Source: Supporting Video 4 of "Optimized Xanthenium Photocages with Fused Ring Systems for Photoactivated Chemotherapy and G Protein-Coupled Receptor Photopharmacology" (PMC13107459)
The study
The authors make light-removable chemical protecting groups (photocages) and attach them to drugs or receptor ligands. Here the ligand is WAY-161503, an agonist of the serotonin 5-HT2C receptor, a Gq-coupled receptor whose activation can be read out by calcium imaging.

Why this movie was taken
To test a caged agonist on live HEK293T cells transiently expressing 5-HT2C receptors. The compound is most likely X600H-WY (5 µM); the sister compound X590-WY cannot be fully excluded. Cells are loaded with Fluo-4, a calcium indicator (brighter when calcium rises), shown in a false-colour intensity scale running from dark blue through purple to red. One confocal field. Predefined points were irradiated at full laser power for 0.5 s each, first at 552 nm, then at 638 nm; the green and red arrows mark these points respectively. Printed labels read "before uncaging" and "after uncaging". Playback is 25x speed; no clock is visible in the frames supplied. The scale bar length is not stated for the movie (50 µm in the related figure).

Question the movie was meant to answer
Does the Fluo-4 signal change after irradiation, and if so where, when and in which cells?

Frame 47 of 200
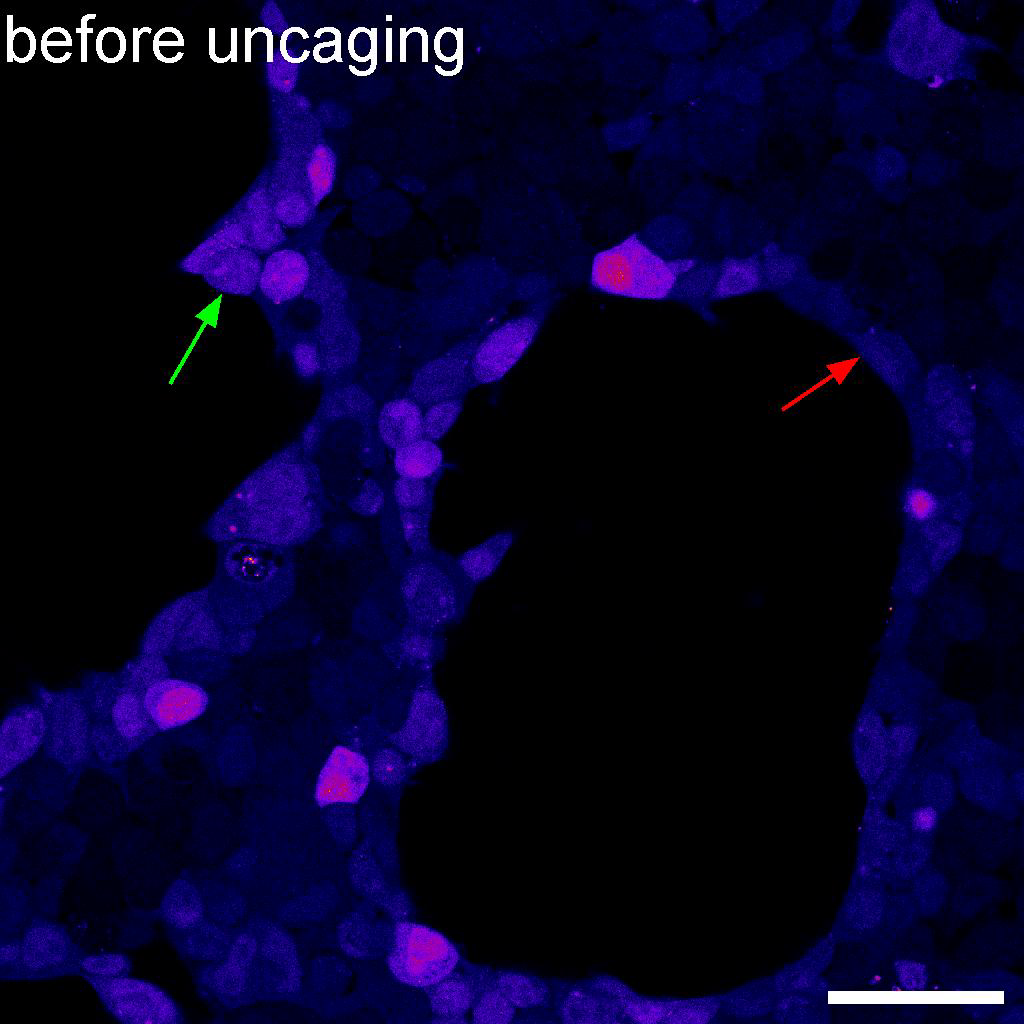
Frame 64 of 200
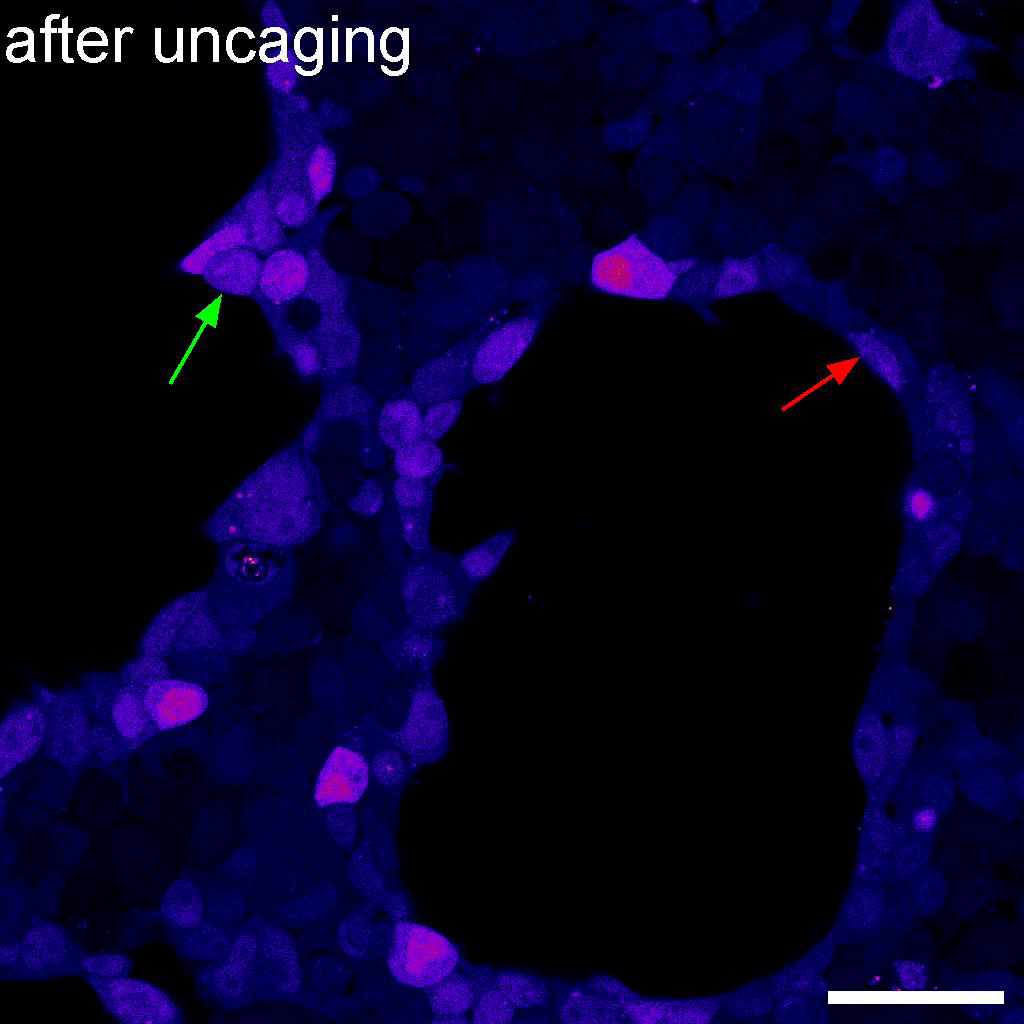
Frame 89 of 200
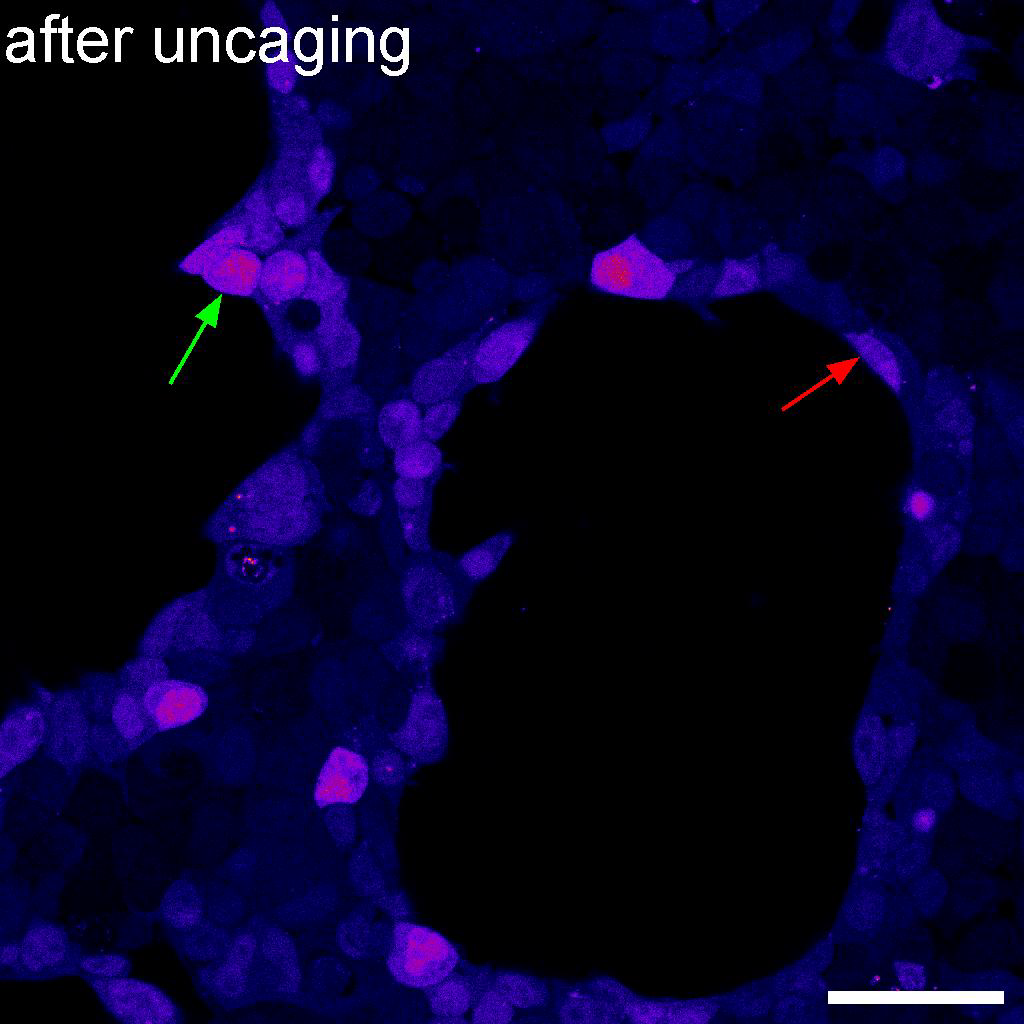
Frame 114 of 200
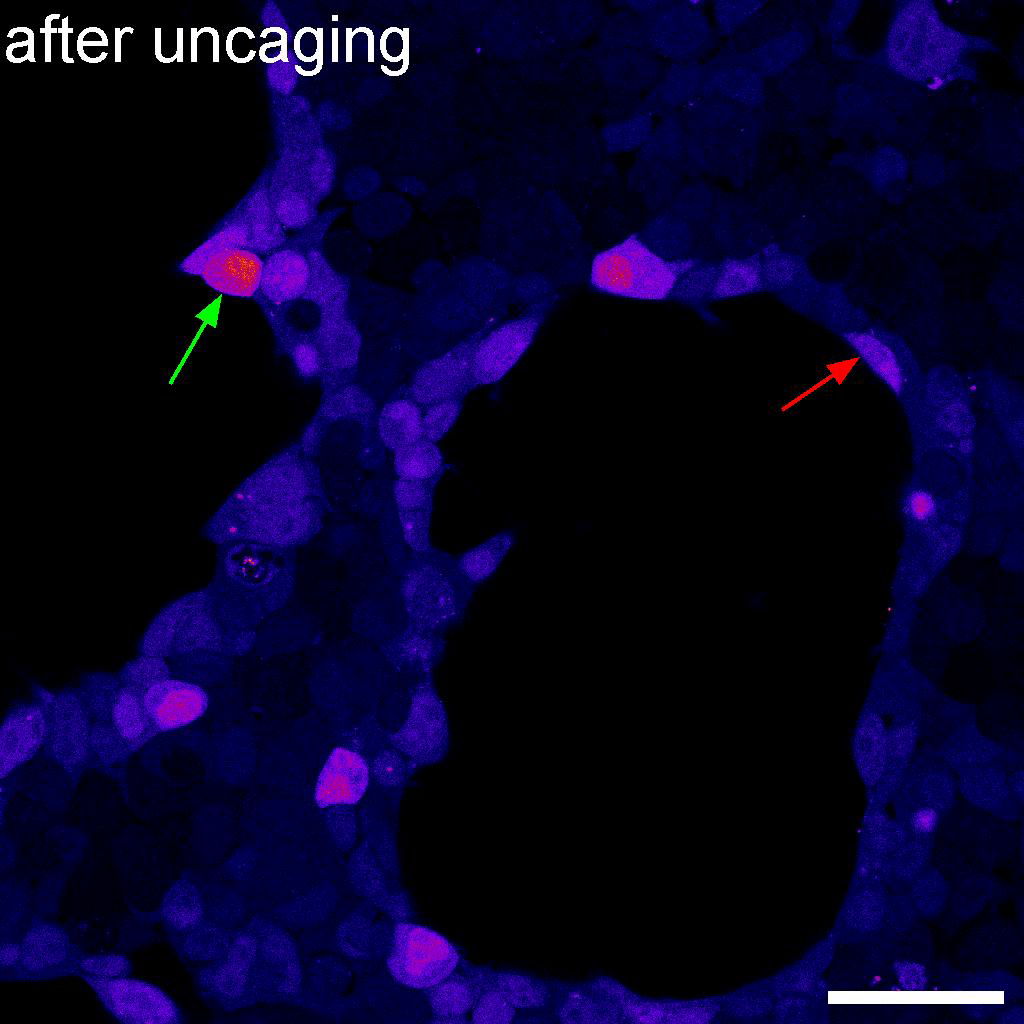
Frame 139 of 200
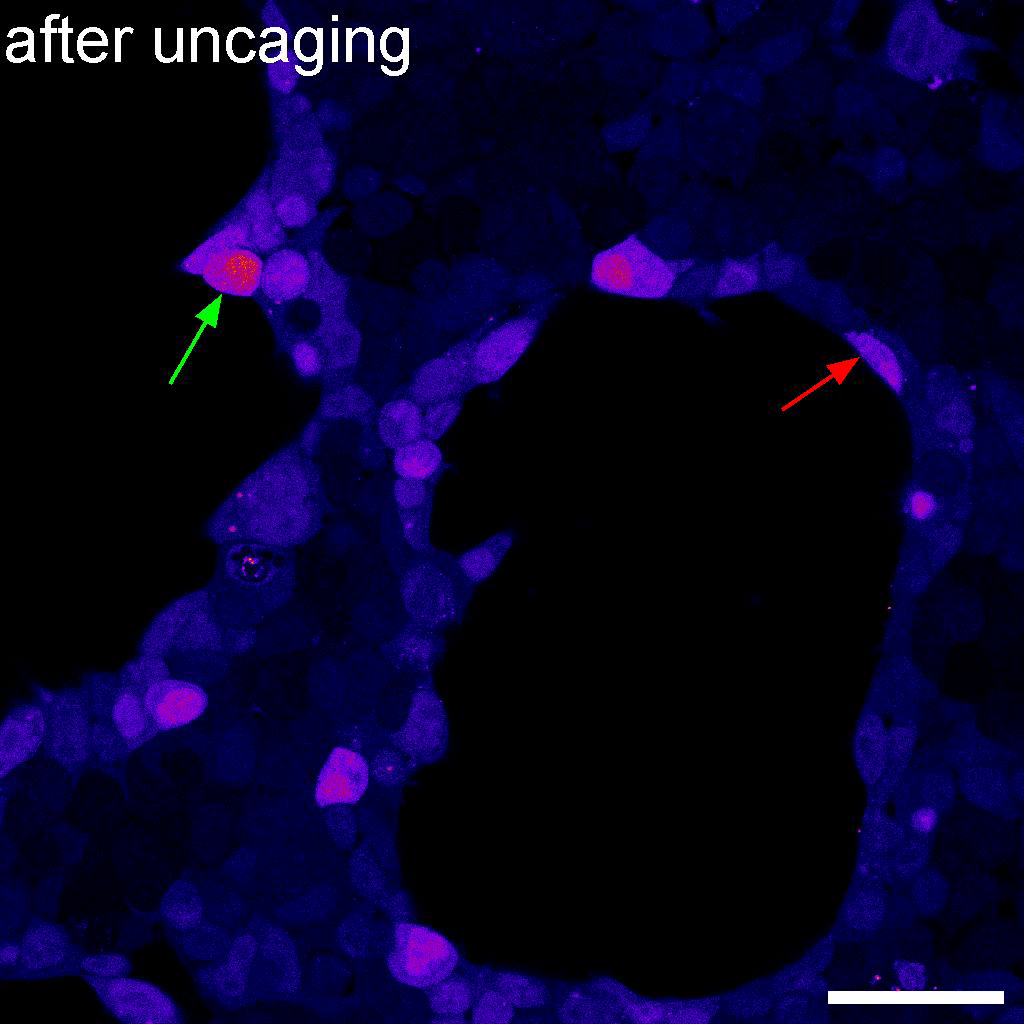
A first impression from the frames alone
The cell at the 552 nm point responds later than its neighbours, then reaches the highest and longest plateau. Frames: the tapered cell and strip rise from about frame 51, while the rounded cell at the arrow gains only about 15% by frame 64. It then accelerates and reaches about 2.7-fold by about frame 108, while the strip falls back. Simple uncaging predicts the earliest response where agonist is most concentrated. Inference: a second, delayed process may operate in the most exposed cell, such as store-operated entry starting late, slow light-induced calcium overload, or recovery from local inhibition. Low receptor expression or a true irradiation spot on the tapered cell would explain the lag more simply.

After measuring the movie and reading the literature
Cell beside green-light spot responds late but strongest
In one of four movies, the cell beside a light-freed drug showed its main calcium rise about 28 seconds after the cell touching it and then stayed brightest; the paper already pictures this and very probably plots the same slow trace, and the cause is untested.

Limits first: this is one cell after one flash, and the tests that could name a cause (receptor marker, antagonist, calcium-free medium, entry blocker, viability dye, photocage without agonist) are not available.

The observation itself is real. With the false colours inverted and cells outlined by hand, the tapered cell reaches half its rise at frame 54-55, the strip to the right at frame 67, and the rounded cell at the green arrow at frame 87, about 31 s after the flash. The rounded cell creeps up by about 10% to frame 64, then climbs to 2.5 times baseline (2.7 in its brightest part) near frame 107. It is still at 2.2 when the tapered cell and strip are at 1.1-1.2. There is no drift or saturation, and the rounded and tapered cells start equally bright.

The proposed special process in the most exposed cell is not supported. The lag occurs at 1 of 4 green points. In the other three movies the arrow cell starts within one frame and before any measured responding neighbour. In other1 the half-times tie, and only the onset leads. The Methods set the light point near, not on, the target cell. The rounded cell lies about 2 um and the tapered cell about 10 um from the arrow tip; freed agonist should cross that gap in a fraction of a second (estimate). The difference therefore more likely lies in the cells than in where the agonist was. Two measured neighbours do not respond at all, and the rounded cell rises almost together, without a wave from the spot. Variable receptor level after transient transfection is my best guess, at about 65%.

Some results go against that reading. The arrow cell is the strongest responder at all 4 green points, and farther cells in other3 are late and weak, so nearness matters. Low receptor level does not by itself explain the highest plateau. Light without compound gives small rises of 10-15% on average, up to about 40% in one of five traces, and lacks the dye, so light damage is not excluded.

The source paper already contains the result. Fig. 7e shows the tapered cell leading at 4.3-13 s and the rounded cell brightest from 39 s. One trace in Fig. S59 matches mine by eye in slow start, shoulder, height and plateau. The text does not discuss it. The nearest other paper opened used the same agonist and beside-cell irradiation but gave averages. What is left is a small caution: one slow trace contributes to the average 'slower' kinetics given for X600H-WY, and may reflect the cell rather than the photocage.

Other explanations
1. Late store-operated entry: about 25% as a part of the plateau (overlaps the best guess), low as cause of the lag. For: lasting plateau, 2.2 mM calcium in the buffer. Untested.
2. Light- or dye-induced calcium overload: about 12%. For: late, large, lasting, in the cell nearest the spot; the paper reports phototoxicity of X590-PP in long assays. Against: light without compound averages only about 10-15%, n = 5, one trace near 40%; the other 3 green-point cells respond at once. The light-only control lacks the dye, so this is not excluded.
3. Irradiation spot really on the tapered cell: about 10%. No coordinates are given; arrow and Fig. 7e put it by the rounded cell.
4. Relay from the tapered cell (coupling or ATP): about 5%. Rise is not led from the tapered side.
5. Chance spontaneous rise: about 5%. Another cell 27 um away (small_low) makes its main rise at fr 149.
6. Recovery from local inhibition: under 5%; no evidence.
7. Drift, saturation or display artefact: under 2%.

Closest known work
PMC13107459 (opened; source): same field, very probably the same trace; lag not discussed. Nearest other paper opened: PMC10557072: same agonist under a BODIPY cage, transient 5-HT2C in HEK293T, irradiation beside the cell, activation within about 100 um. Differs: the passages read give 10-cell averages, not the order of neighbours. PMC5855233 (opened): transfected HEK293 cells vary strongly in expression and receptor plasmid dose alters calcium signal; array spots, not uncaging latency. PMC5276804 (not opened, listing only): a lead on differing stores. Searches did not retrieve a direct single-cell latency paper; that latency varies with drive is established knowledge. Left as new: only the explicit single-cell timing in one cell.

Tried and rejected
Drift and saturation (none). Uneven starting brightness (equal F0). Wave entering from the arrow or the tapered cell (edge pixels of that map are unreliable). General rule that the arrow cell lags (0 of 3 others). Automatic watershed merged the rounded and tapered cells and split the other1 arrow cell, so hand-placed outlines replaced it. Field-wide step at frame 51: 4-5% within 30 um, but a 5% fall in the 60-100 um ring that is unexplained (perhaps label pixels), so not relied on. The colour inversion is poorer in other1 (p95 residual 35), so its ninefold rise is approximate. First script failed on an import.

